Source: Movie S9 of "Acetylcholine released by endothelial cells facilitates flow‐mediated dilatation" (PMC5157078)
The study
The authors cut open arteries from male Sprague-Dawley rats, pin them flat with the lumen side exposed (en face), pass fluid over the endothelium and image calcium in fields of about 150 cells, before and after drugs, to test what signalling operates during flow.

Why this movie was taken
It tests a low dose of atropine, a muscarinic receptor blocker. The cells are loaded with the calcium dye Cal-520/AM (grey, brighter when calcium rises). Two recordings from one preparation follow each other, with title cards and labels: first a control with flow started at 17 s, then flow in 100 nM atropine after 20 min incubation. Wide-field fluorescence, acquired at 10 Hz; flow in these experiments was usually 1.5 ml/min. A clock in seconds is printed. Scale bar 50 µm. The title card and caption heading say mesenteric artery; the caption text also says carotid, probably by mistake.

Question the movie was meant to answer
How does endothelial calcium behave when flow is applied, without and with atropine?

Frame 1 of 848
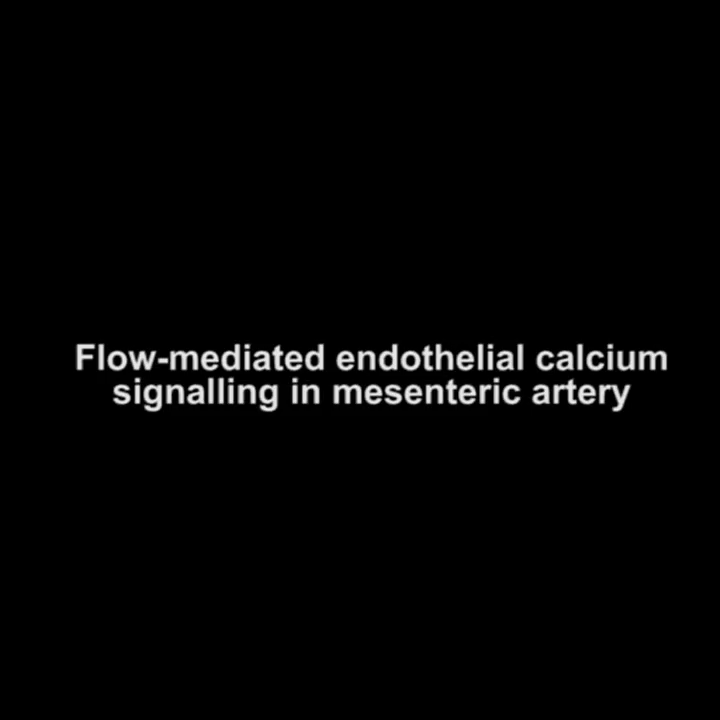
The system is the endothelium of a rat mesenteric artery, a single sheet of cells that lines the lumen and is coupled by gap junctions. In life, blood flow drags on these cells. In arteries generally, they answer with a rise in cytosolic calcium, released from the endoplasmic reticulum through IP3 receptors, entering through plasma membrane channels, or both. That calcium activates nitric oxide synthase and calcium-gated potassium channels, which relax the underlying smooth muscle.

How force becomes a calcium signal is less settled. Cells may sense shear directly, or flow may make them release a transmitter that acts back on their own receptors. Endothelial cells carry muscarinic receptors, mainly M3, which couple through Gq and phospholipase C to IP3, and non-neuronal acetylcholine release has been reported in endothelium. Atropine at 100 nM should occupy most of these receptors, so a response that depends on acetylcholine should shrink, while purely mechanical entry should survive. Cal-520 will report calcium cell by cell, with the same preparation as its own control.

No cells are visible yet: this is a title card, which names the mesenteric artery, so resting calcium and the health of the sheet cannot be judged until the control recording begins.

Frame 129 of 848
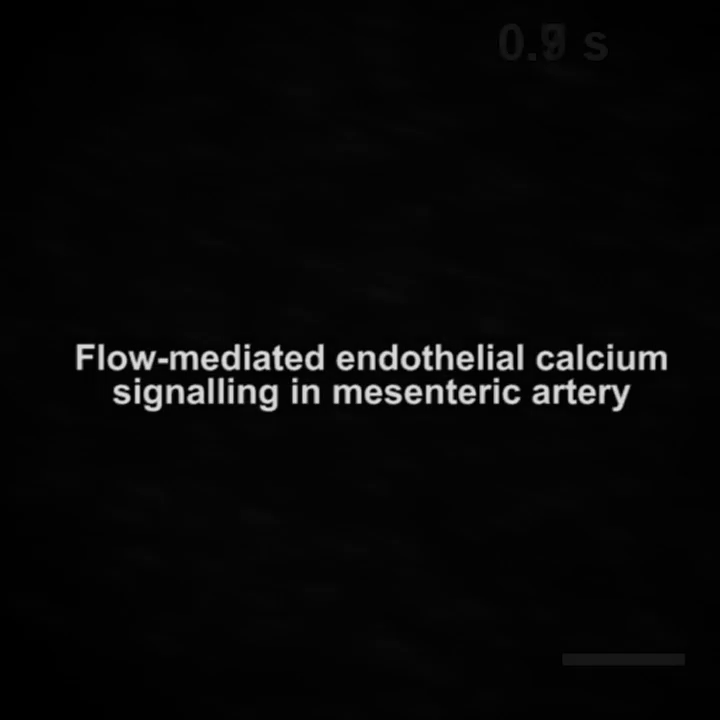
The endothelium is still at rest, about 16 s before flow begins: the control recording is only now fading in under the title, and its clock reads less than 1 s. Faint elongated streaks, mostly slanting the same way, are probably the first sight of dye-loaded cells. Arterial endothelial cells typically lengthen along the axis of the blood flow they lived under, so the shared slant probably marks the vessel's long axis and suggests a sheet that kept its order after the artery was opened and pinned.

The dimness comes from the fade, so it says nothing about resting calcium. Without flow, endothelium in other preparations keeps cytosolic calcium low by pumping it into the endoplasmic reticulum and out of the cell, with occasional local IP3-receptor release in scattered cells. Whether this sheet is that quiet has to be judged from the seconds before 17 s, which set the baseline for both flow responses.

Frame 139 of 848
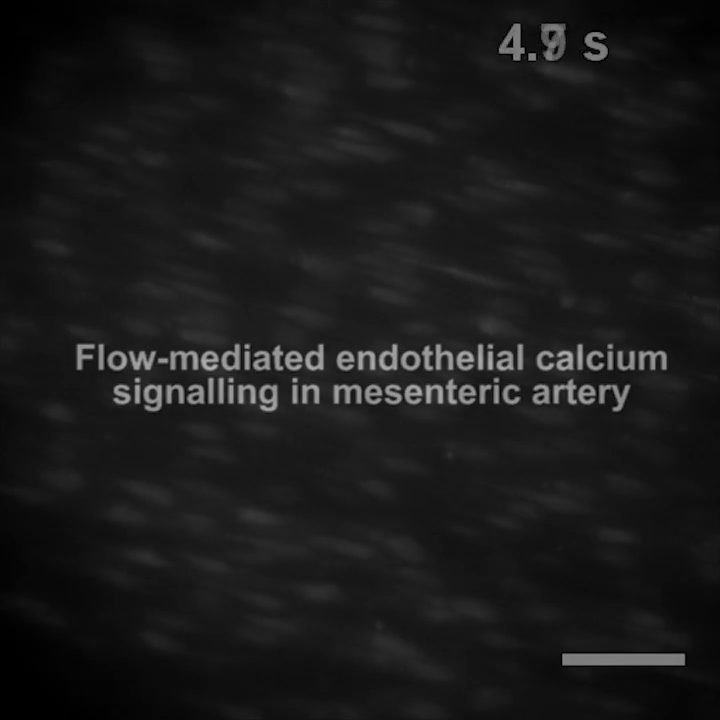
The endothelium is still resting, about 12 s before flow, but it is not silent: one cell in the upper left raises its calcium by itself. Against the fade, which brightens the whole sheet in step with the printed scale bar, this cell climbs from about 3 s, stands roughly 40% above its own resting level at 4 s and is already falling by 5 s, while its neighbours follow the fade alone. A rise lasting a couple of seconds in one cell is what release through IP3 receptors would give, and in rat mesenteric endothelium spontaneous events have been traced to those receptors (PMC6891240).

The cells are now clear enough to support the earlier reading of an ordered sheet, since dye-loaded bodies fill most of the field and share one slant. Most bright bodies are only about 15–20 µm long, shorter than arterial endothelial cells usually are, so they are probably the thick region around each nucleus, where wide-field imaging collects the most dye, with the thin cell margins lost between them.

Some cells look brighter than others, but Cal-520 reads at a single wavelength, so thickness, dye loading or resting calcium could each explain this. Only each cell's change from its own baseline will report signalling.

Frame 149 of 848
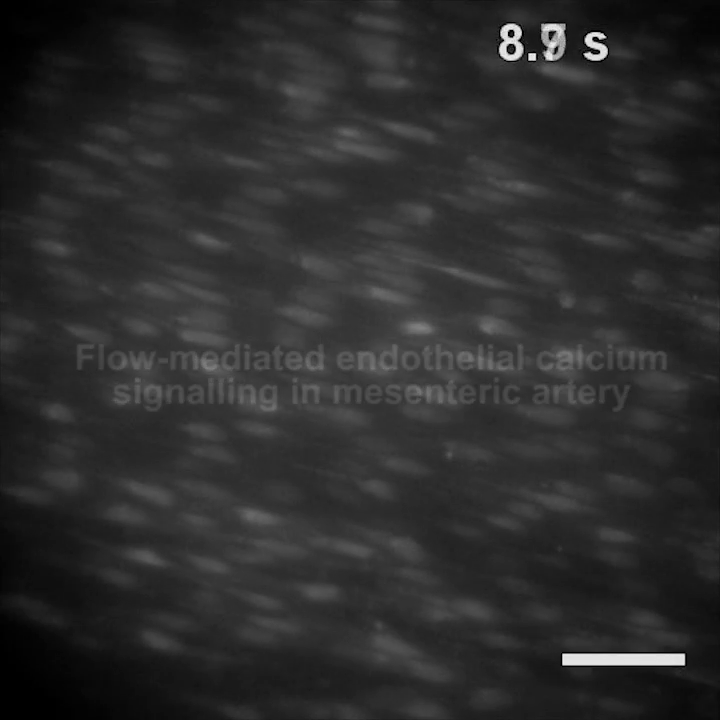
At least three well-separated endothelial cells fire by themselves between about 7 and 9 s, some 8–10 s before flow starts. Two in the upper part of the sheet rise together to about 60% above their resting level near 8 s, although they lie more than 100 µm apart, and one just right of the centre of the field reaches about 40%. All three are falling by 9 s. The upper-left cell that fired earlier has meanwhile returned to rest. The cells around each of them brighten only in step with the fade, so each signal stays within one cell.

Spontaneous rises like these in unstimulated endothelium usually come from IP3 receptors on the endoplasmic reticulum, where released calcium helps open neighbouring channels, so IP3-driven release is the likely source here. A brief influx could look the same. Gap junctions are probably present, but whatever passes through them has not triggered visible release next door.

The baseline is therefore quiet but not silent, and a response to flow will have to show as many more cells rising, or larger rises, after 17 s.

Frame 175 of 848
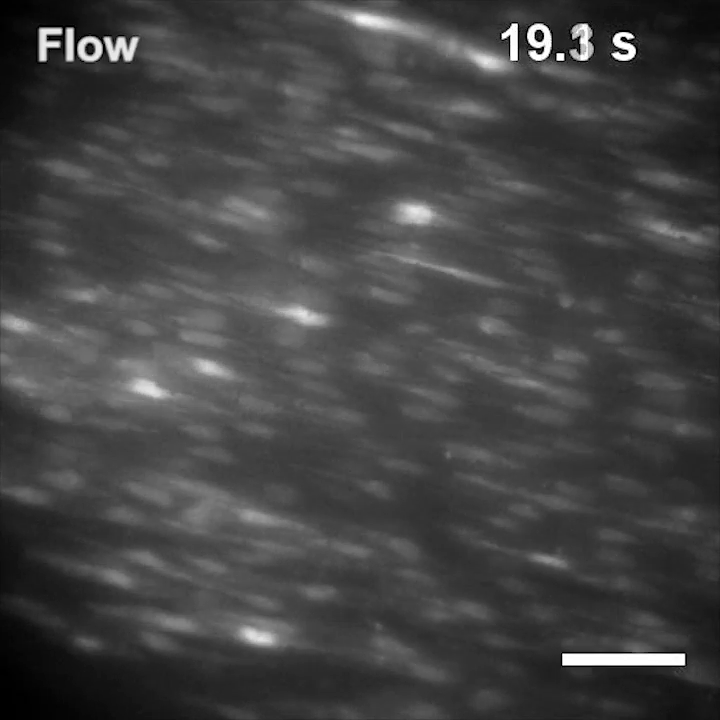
The endothelium begins to answer flow, and it does so through scattered individual cells rather than as one sheet. The spontaneous rises have subsided and the sheet is quiet at about 15 s. Within about half a second of flow onset, two well-separated cells brighten. By just over 19 s a dozen or so stand out strongly, while many neighbours stay near baseline. The sheet moves by less than half a micrometre as flow starts, so these rises are calcium rather than movement, and the small jolt confirms that fluid is dragging on it.

The responders arise far apart, with no front travelling between them, so cells probably differ in their threshold or speed of response. Gap-junction spread may add more later. A lag of up to two seconds leaves time for a released transmitter to act through Gq and IP3, but direct mechanical entry followed by store release would fit equally well.

Active cells now show long, faint margins around a brighter core, which supports the earlier reading that the short bodies are thick perinuclear regions.

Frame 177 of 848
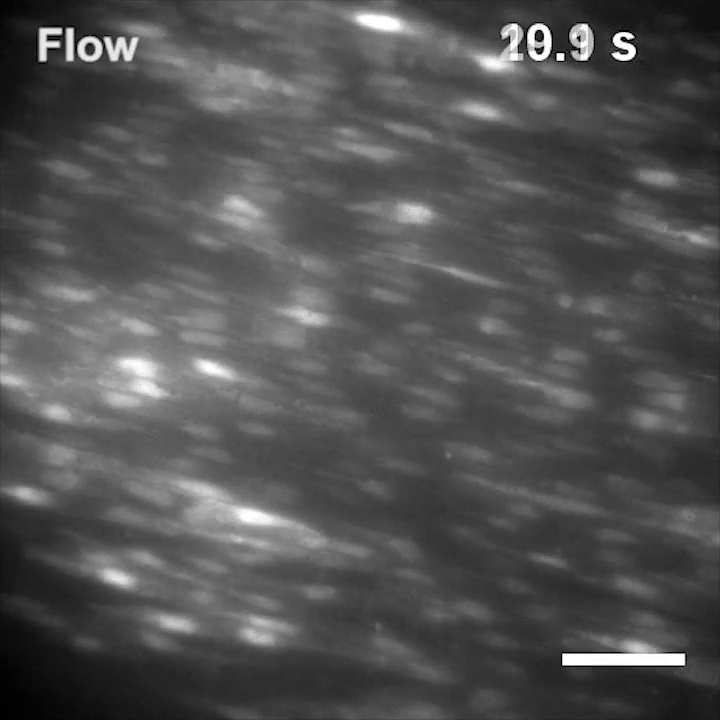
The flow response is recruiting cells quickly: in under a second, to about 20 s, the number of strongly active endothelial cells roughly doubles to about twenty. Some recruits arise far from any bright cell. Others flank a cell that was already active, making a small cluster on the left side of the sheet. That pattern would fit local spread by gap junctions or a released transmitter, but also neighbours sharing a similar sensitivity, and there is still no continuous front.

Meanwhile a few early responders, including the one near the centre of the field, are already dimming while others climb. Each cell therefore seems to run its own transient, in which release or entry is soon countered by pumping calcium back into the endoplasmic reticulum and out of the cell. In several recruits the long margins brighten with the core, so the rise probably fills the cytosol. Fast, cell-wide upstrokes suit regenerative IP3-receptor release, though entry could still be the trigger.

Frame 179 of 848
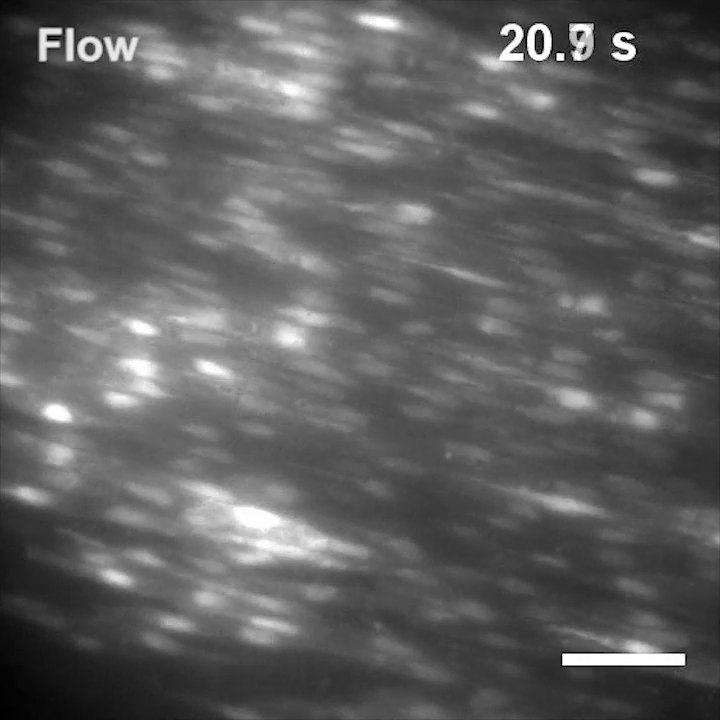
The endothelium is still recruiting cells about 3.5 s after flow began, and activity is now gathering into neighbourhoods. By about 20.8 s a patch of several adjacent cells near the top left has risen within the same second. Beside the early responder just left of centre, an adjoining cell fires as the first one dims, and in the lower left a strong responder climbs further while the long cells flanking it brighten. Out-of-focus glow adds some of that last rise, but the flanking cells show their own sharp outlines.

This supports local spread more than the earlier scatter did, probably through IP3 or calcium crossing gap junctions, or through a transmitter such as acetylcholine acting on nearby cells. Neighbours with similar thresholds remain possible. Isolated cells also keep switching on toward the right, where no bright neighbour preceded them, so spread cannot explain all the recruitment. Cells are still peaking and declining out of step, which suggests that each one sets its own release and clearance.

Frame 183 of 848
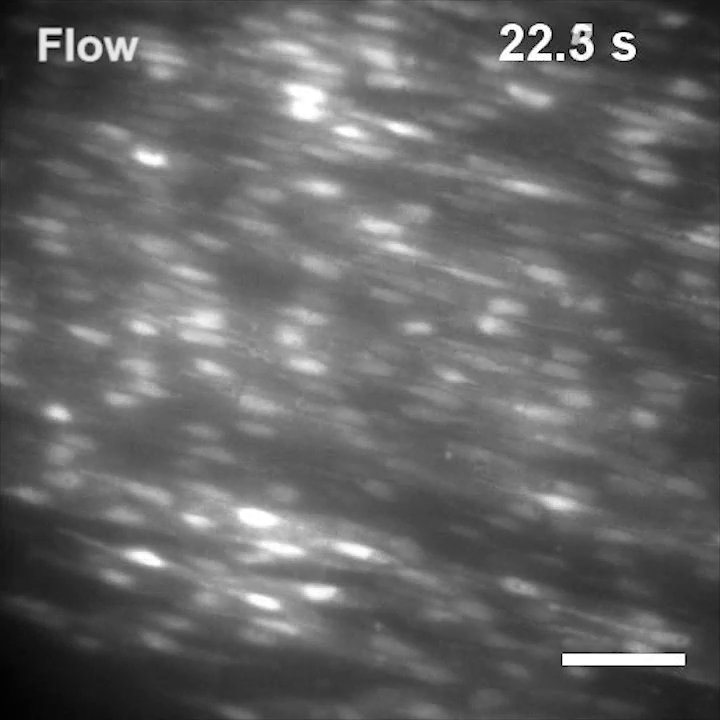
The endothelium's flow response peaks here, about 5 s after onset: by 22.4 s the sheet as a whole is about twice as bright as at rest. At least two thirds of the measured cells stand out above the glow around them at some point in the burst, so this is a response of most of the sheet rather than of a few sensitive cells. The cells do not peak together. By about 21.6 s two adjoining cells in the upper-left patch have risen sharply, and a lone cell nearby fires too. By 22.4 s several more cells are bright in the lower left, and moderate rises appear through the centre and right, while the first cluster on the left is already dimming.

Calcium also seems to move within cells. In the upper-left and lower-left patches, broad cell bodies and margins glowed first; by 22.4 s that glow has faded and compact ovals stand out. In other cells, nuclear calcium follows the cytosol and clears more slowly, so these ovals are probably nuclei, rather than just thick perinuclear cytoplasm as I suggested. Different cells contributing overlapping signals could mimic this sequence.

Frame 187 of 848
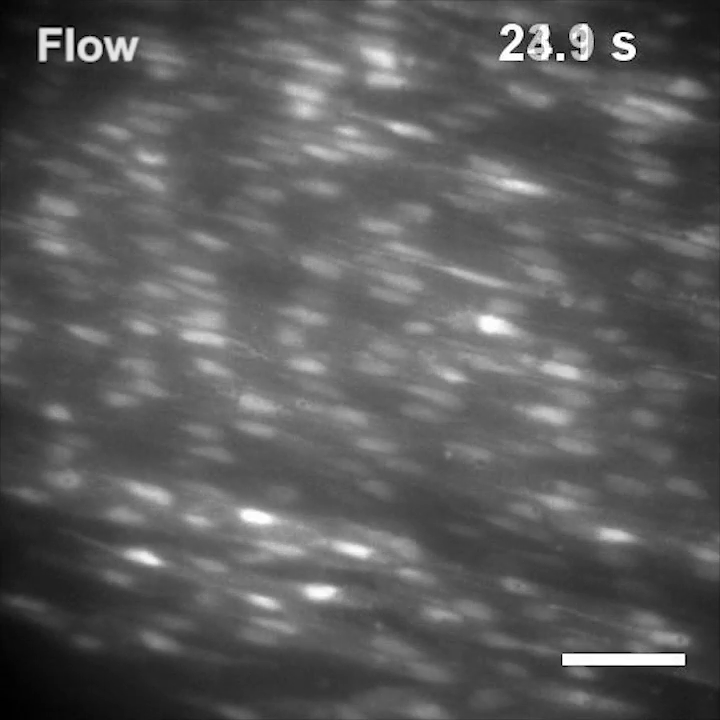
The endothelium is just past its peak, but recruitment has not ended: some patches are fading while other cells only now join, about 7 s after flow began. The upper-left patch, at its brightest near 22.5 s, has largely faded by 24 s. Right of centre, one cell climbs sharply by about 23.2 s and stays strong, even as the cell touching it dims. Several more cells farther right and toward the lower right also rise. The late responders are scattered and not joined to the fading patches by any visible front, yet there is a loose order across the sheet: cells in its left third tended to reach half their rise between one and two seconds before those in the centre and right. A transmitter accumulating or being carried along with the fluid, patches of differing sensitivity, or relay through gap junctions could each give such an order, and the direction of flow is not marked.

Recovery differs too: several compact ovals in the lower left are still bright after more than a second, while others beside them dim. Slow clearance from nuclei probably contributes, but continued release or entry in those cells would look the same.

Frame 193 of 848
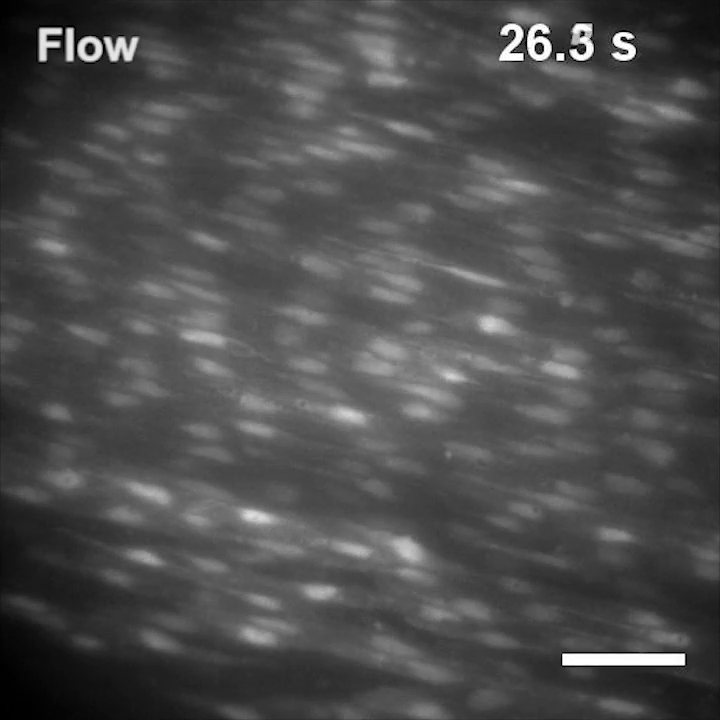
The endothelium is now clearing calcium faster than it recruits new cells, although flow continues, so the sheet's response is declining from about 24 to 26.5 s. The bright ovals in the lower left and the strong late responder right of centre fade gradually over more than two seconds, whereas many upstrokes took under one. That asymmetry fits fast release followed by slower pumping, with slow nuclear clearance prolonging the tail. Fading under steady flow could reflect IP3-receptor inactivation, partly emptied stores or washout of a released transmitter.

A few cells still join. One just below the centre fires by 24.8 s and stays bright, and moderate rises appear in a small group near the centre. In the lower part of the sheet, a cell beside a fading responder first glows diffusely, then brightens into a compact oval by 26.5 s, which supports the idea that nuclear calcium follows the cytosol. Its position also fits local relay, but delayed independent firing remains possible.

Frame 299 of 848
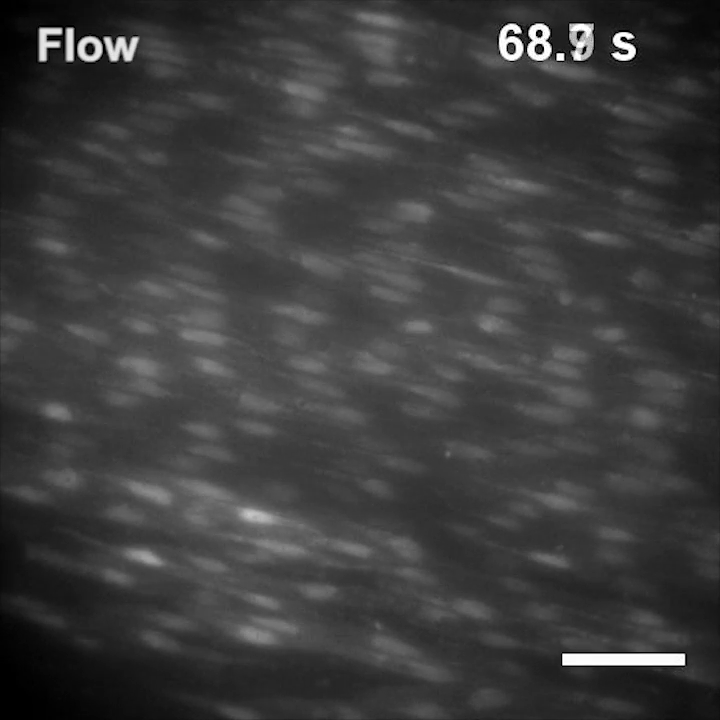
With flow still on, the endothelium has moved from its initial burst into a lower, sustained phase. The sheet does not return to rest: it is about a third brighter than before flow at 34 s and still about a fifth brighter at 69 s, and since bleaching can only pull brightness down, calcium probably stays raised in many cells. Out-of-focus light prevents assigning this plateau to every cell.

On top of it, single cells and small groups keep firing out of step, at a rate of about one clear rise per second somewhere in the field, far more often than before flow. Several cells fire more than once. One in the lower right peaks near 35, 48 and 68 s, one at the lower-left margin near 55 and 65 s, and the cell right of centre that had fired before flow does so again near 59 and 67 s. Two adjoining cells left of centre rise together near 55 s. Repeated rises need stores that refill, so lasting store depletion is unlikely to explain the end of the burst; a lower but continuing IP3 level, with receptor inactivation after each spike, fits better.

One lower-left cell never comes down, staying about 50–80% above its own resting level with small further rises, which suggests maintained release or entry.

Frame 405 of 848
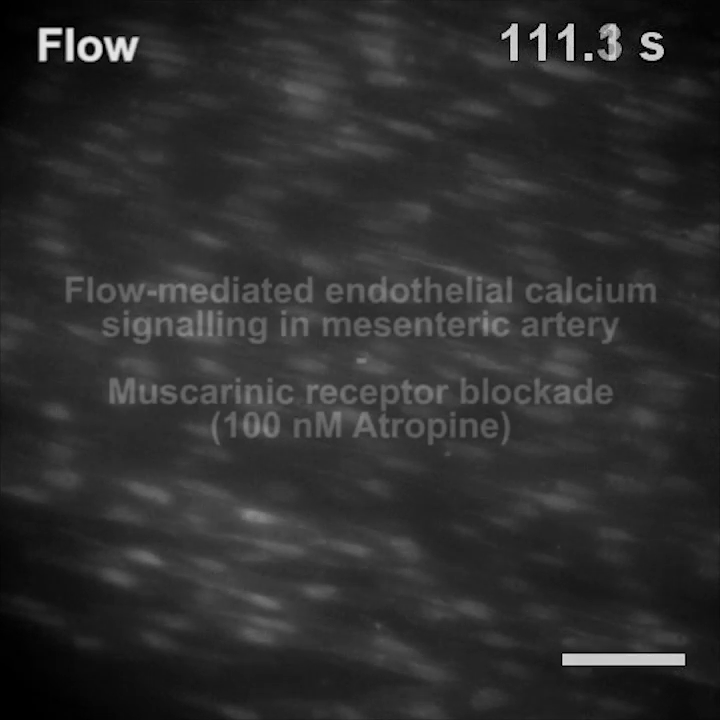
The endothelium keeps the same active plateau from 69 to about 109 s: flow is still on, no second sheet-wide wave appears, and single cells go on firing out of step at close to one clear rise per second. Some do so with a rhythm. The cell right of centre peaks near 80, 92 and 104 s, about every 12 s, and one in the lower right near 77, 91 and 100 s. Neighbours mostly do not match, so these look like repetitive releases within single cells, as IP3 receptors give when IP3 stays modestly raised.

The sheet remains some 15–20% brighter than before flow, although slowly declining. The persistent lower-left responder stays about 50–60% above its own rest throughout and never drops back between its small peaks, which makes sustained entry or maintained release likelier than widely spaced transients, though calcium overload in a damaged cell is also possible.

The control response therefore has two parts, a burst lasting about ten seconds and a long phase of raised calcium with repeated single-cell spikes. The final dimming is the fade to the atropine card, not falling calcium. Both parts are what atropine must be tested against, remembering that a second flow exposure could itself respond less.

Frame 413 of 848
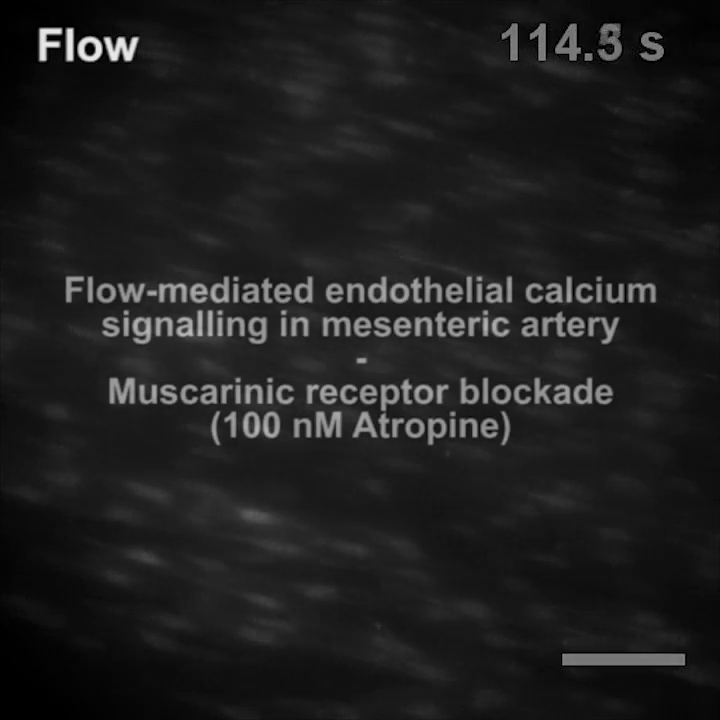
The endothelium is still signalling in the last seconds of the control, although the movie is fading. From about 111 to 114.5 s all the cells dim together in step with the scale bar, but against that fade one cell near the top of the sheet climbs to about a quarter above its recent level near 112 s and then falls. The single-cell firing of the late flow phase therefore continues for as long as it can be followed. The persistent responder in the lower left keeps pace with the fade, so its calcium is still raised, although its cause remains open.

The sheet ends its control run in this active late phase, with flow on. The 20 min incubation that follows is not shown. It should give atropine time to occupy the muscarinic receptors, and probably lets the cells refill their stores and recover from IP3-receptor inactivation. If so, a weaker second burst would be harder to blame on exhausted cells, but without a time-matched repeat in this movie, rundown cannot be excluded.

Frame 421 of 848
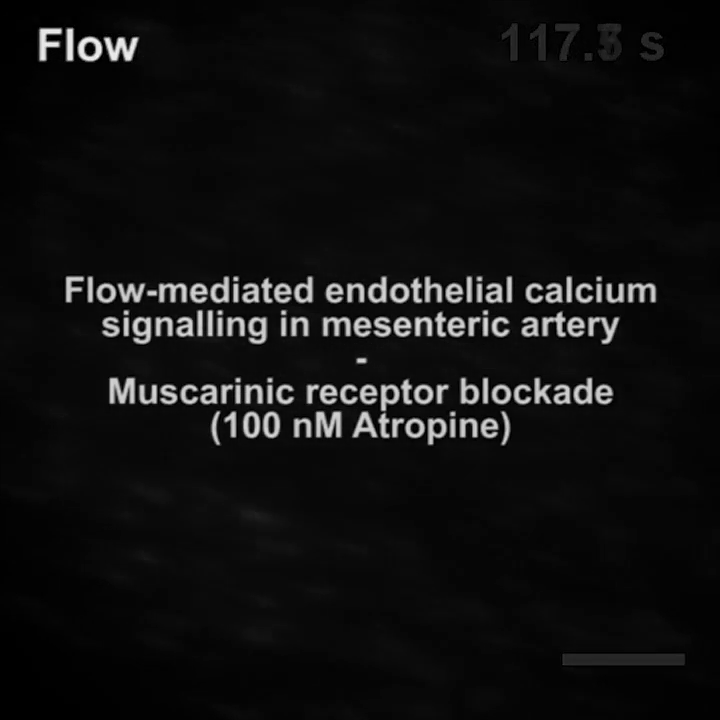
The endothelium still signals as the control fades out between about 114.5 and 117.5 s. One cell toward the left side of the sheet pulls ahead of the fade, reaching nearly 40% above its recent level at about 116 s, and the persistent responder in the lower left gains a little as well and stays the brightest until it almost disappears. Its calcium therefore remains raised to the end of the control.

The next recording will test the same sheet with its muscarinic receptors blocked. Atropine binds M3 receptors with roughly nanomolar affinity in other tissues, so 100 nM should occupy nearly all of them after 20 min. It competes with acetylcholine, however, so a very high local concentration released between cells could partly overcome it. If the persistent cell is still bright before flow restarts, damage or sustained entry becomes likelier than a lasting effect of flow, provided the same cell can be recognised.

